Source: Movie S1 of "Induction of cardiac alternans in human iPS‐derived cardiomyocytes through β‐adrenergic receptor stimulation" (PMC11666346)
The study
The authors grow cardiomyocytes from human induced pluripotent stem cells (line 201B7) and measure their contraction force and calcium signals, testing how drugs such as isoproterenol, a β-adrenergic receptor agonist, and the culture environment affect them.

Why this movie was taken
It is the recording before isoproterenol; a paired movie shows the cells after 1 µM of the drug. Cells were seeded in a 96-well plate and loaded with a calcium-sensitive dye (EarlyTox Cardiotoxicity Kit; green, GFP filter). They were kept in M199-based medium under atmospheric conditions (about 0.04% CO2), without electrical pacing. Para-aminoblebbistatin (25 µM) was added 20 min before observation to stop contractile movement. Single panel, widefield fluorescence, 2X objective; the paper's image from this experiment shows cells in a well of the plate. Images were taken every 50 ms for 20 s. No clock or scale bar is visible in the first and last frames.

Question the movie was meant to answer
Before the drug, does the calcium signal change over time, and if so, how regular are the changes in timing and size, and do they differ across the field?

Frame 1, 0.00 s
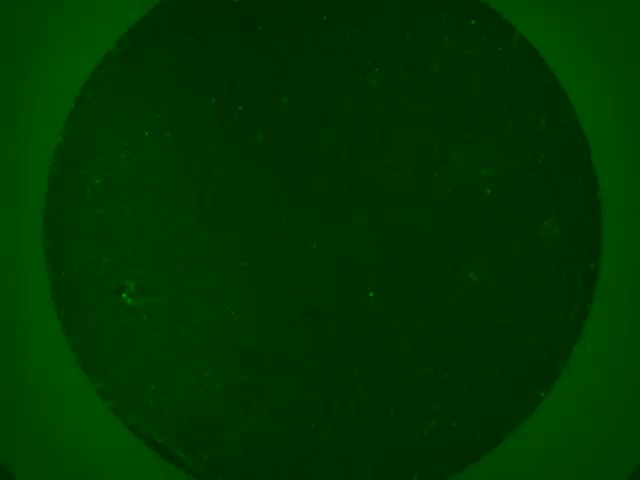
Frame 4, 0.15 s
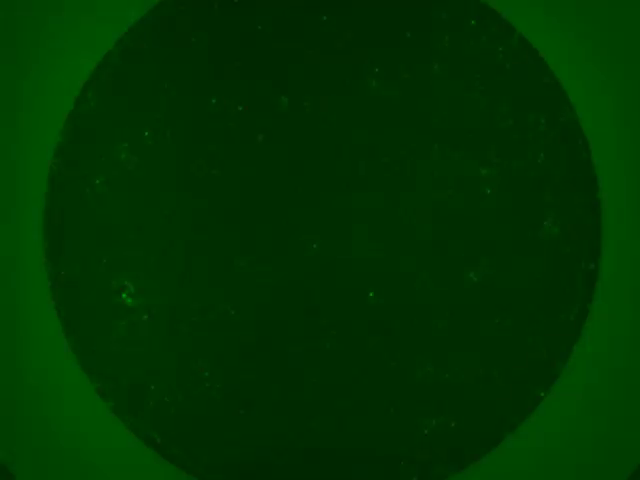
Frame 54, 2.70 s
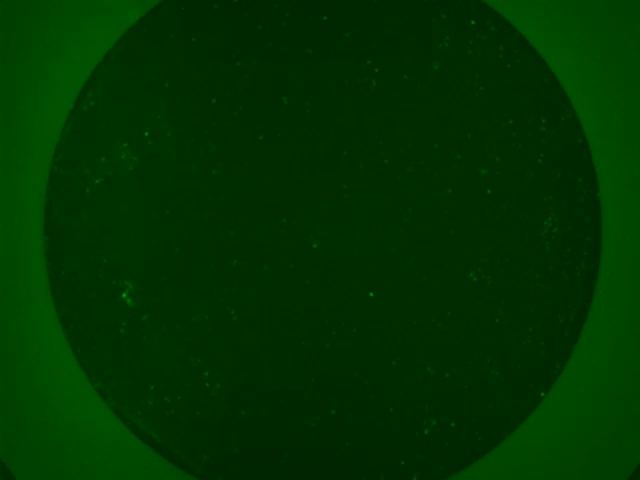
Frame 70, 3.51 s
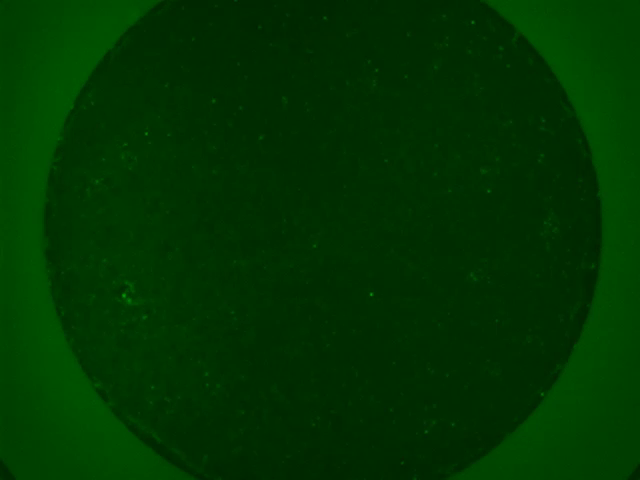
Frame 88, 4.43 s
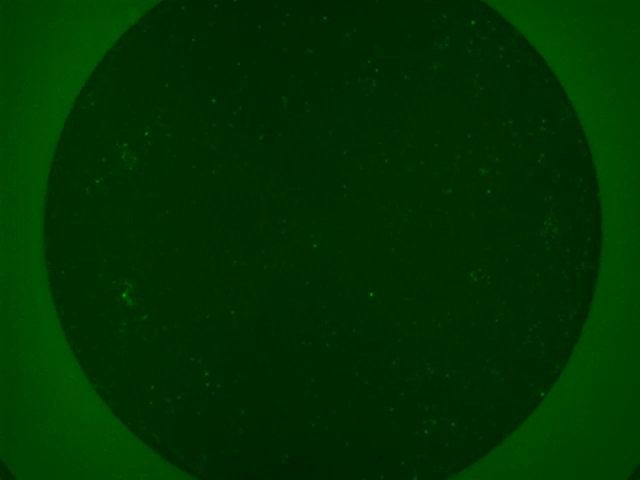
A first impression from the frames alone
Recovery order is the reverse of activation order: the first cells to fire hold calcium longest. Frames: every transient rises first on the left or lower left, by roughly 20-30 ms. Yet the left passes half-height on the way down about 0.25-0.3 s after the right (left side still raised at 3.51, 6.82, 10.23, 16.54 and 20.00 s). The recovery gradient is about ten times larger than the activation delay and opposite in sign, so late firing cannot cause it. Established knowledge: in intact ventricle early-activated muscle often has longer action potentials, and electrotonic loading lengthens them near a source and shortens them near a boundary where a wave ends. Inference: in a nominally uniform sheet this could be electrotonic modulation, a regional difference in cell subtype or maturity, or a gradient in density, pH, oxygen or temperature. A 0.3 s difference seems large for electrotonic loading alone in a well only millimetres wide. The background does not predict it. It would matter for drug assays that average the whole well, because isoproterenol could change the mean by changing the gradient.

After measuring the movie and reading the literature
One side of the well stays calcium-loaded longer
In one well of human stem-cell-derived heart cells, calcium stays high about 0.3 s longer at the left edge than at the right on all five complete beats, although each beat enters from the left side only about 17-31 ms earlier, and the long-lasting patch stays in place when the starting point shifts.

What cannot be settled comes first. This is one well in two movies, with no pacing, plate rotation, voltage or staining. A test of whether activation and recovery gradients oppose more than two arbitrary smooth gradients would came out weak: 19% of rotations do as well before the drug and 8% after.

What is seen is firm. Before isoproterenol, six transients start at the lower-left or left margin. Lower left precedes right by 17-31 ms on 6 of 6 beats, less than one frame but constant in direction. Recovery runs the other way: the left patch stays above half height 0.28-0.33 s longer than the right on 5 of 5 complete beats, through a longer plateau and slower decay. Saturation, background, display gamma and motion do not produce it. Tiles matched for amplitude still differ by 0.26-0.27 s in 3 of 3 bins.

The first reader's title needs narrowing. The first cells to fire are usually not those that hold calcium longest: lower left fires before the patch on 5 of 6 beats, by 13-16 ms. Same side is right; same cells is not.

That mismatch is useful. The patch keeps its place on 5 of 5 baseline and 15 of 15 drug beats. The origin is at the left edge on all 15 drug beats, but on only 1 of 6 baseline beats, and on that beat the patch was not prolonged further. Duration roughly halves everywhere with drug. An effect imposed by the activation sequence should follow the source and be smaller: rat and pig ventricle lose about 1.0 and 0.26 ms of duration per ms of delay (PMC3792354), against 11 and 4 here, although sub-frame timing makes these slopes rough.

The inferred cause is a fixed regional difference in cell state or local environment, about 65%. Some evidence points elsewhere. Duration also declines smoothly beyond the patch (rho -0.81 with distance across), as loading would predict, and correlates with amplitude in mid-well (-0.48) and baseline brightness at left (+0.47), as dye buffering might. With drug, focus and patch largely coincide.

For whole-well assays, the left-right difference shrinks from about 0.3 to 0.1-0.17 s with drug, mostly by scaling, so the reader's concern is only modestly supported.

The paper analyses alternating amplitude. Figure 3 pools the baseline and shows regions only after drug, where left traces look slightly broader without comment. Fixed long- and short-duration regions in human stem-cell-derived cardiomyocytes, too different for electrotonic effects, were already mapped by voltage (PMC4700458). This is a calcium example of that known heterogeneity in one well.

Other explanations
1. Electrotonic prolongation by the activation sequence. For: right sign, monotonic fall away from the origin, relation persists outside the patch (rho -0.76). Against: 4-11 times steeper than the rat slope (more for pig); the patch does not follow the focus. However, human transmural slopes of -1.36 +/- 1.9 exist (PMC5142177), sub-frame lags make our slope uncertain, and calcium is not voltage. Sole cause about 8%; minor contributor likely (inference).
2. Dye loading, buffering or a saturating left peak. For: left dF/F 0.24 against 0.39 at centre, flat top; duration-amplitude rho -0.48 mid-well, duration-baseline rho +0.47 at left. Against: amplitude-matched tiles still differ in 3 of 3 bins: 0.858 against 0.590 s (29 left, 7 right tiles), 0.845 against 0.571 s (31, 23), 0.831 against 0.568 s (21, 32). Amplitude is not dye concentration, so not excluded. About 15%.
3. Optics, scatter, gamma. Against: offset and gain do not alter half-height time; gamma tests unchanged. Plate rotation not available. About 4%.
4. Residual motion. Against: at most 0.2 px with a working control. About 2%.
5. Temperature, pH or oxygen gradient: not separable from cell identity; included in the 65%.
6. Late firing on the left: excluded, 0 of 6 beats. Remainder (about 6%): not identified.

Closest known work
PMC4700458 (opened, passages): nearest. Human ES-cell cardiomyocyte clusters contain contiguous long- and short-duration regions, differences around 100 ms with activation typically under 15 ms, electrotonic cause rejected on size. Differs: voltage, dissected clusters, paced at 90 bpm, and duration shortening did not correlate with later activation. Left as new here: calcium, a whole spontaneously beating well, a patch that stays put under isoproterenol, and opposed gradients, in one well.
PMC3792354 (opened, passages): activation-duration slopes -1.03 rat and -0.26 pig; same sign, far smaller, voltage.
PMC5142177 (opened, passages): human heart; negative coupling in some pacing configurations (transmural slope -1.36 +/- 1.9), lost in others because duration does not adapt to stimulus site. Same idea of fixed duration with a changing origin; whole heart.
PMC9135279 (opened, passages): relates hiPSC-culture properties to distance from the pacemaker; the listed properties do not include duration.
PMC9830584 (opened, passages): wide-field calcium and voltage mapping of hiPSC-cardiomyocytes; no recovery-order result in the passages read.

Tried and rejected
Shared-error inflation: rejected, split-beat rho -0.77. Saturation, offset, gamma: rejected. Motion: rejected. Amplitude alone: rejected in 3 of 3 matched bins. Late firing at left: excluded, 0 of 6 beats. Treating tiles as independent: rejected; rotation gives 19% and 8%. S3/S4 as negative controls: field too small. Two large drug-beat leads: one duplicate frame, one probable interpolation error. Speed of 20-29 cm/s assumes a standard well diameter; indicative only. My earlier wording that the focus simply moves with drug was too tidy: one baseline beat already starts at the left edge.

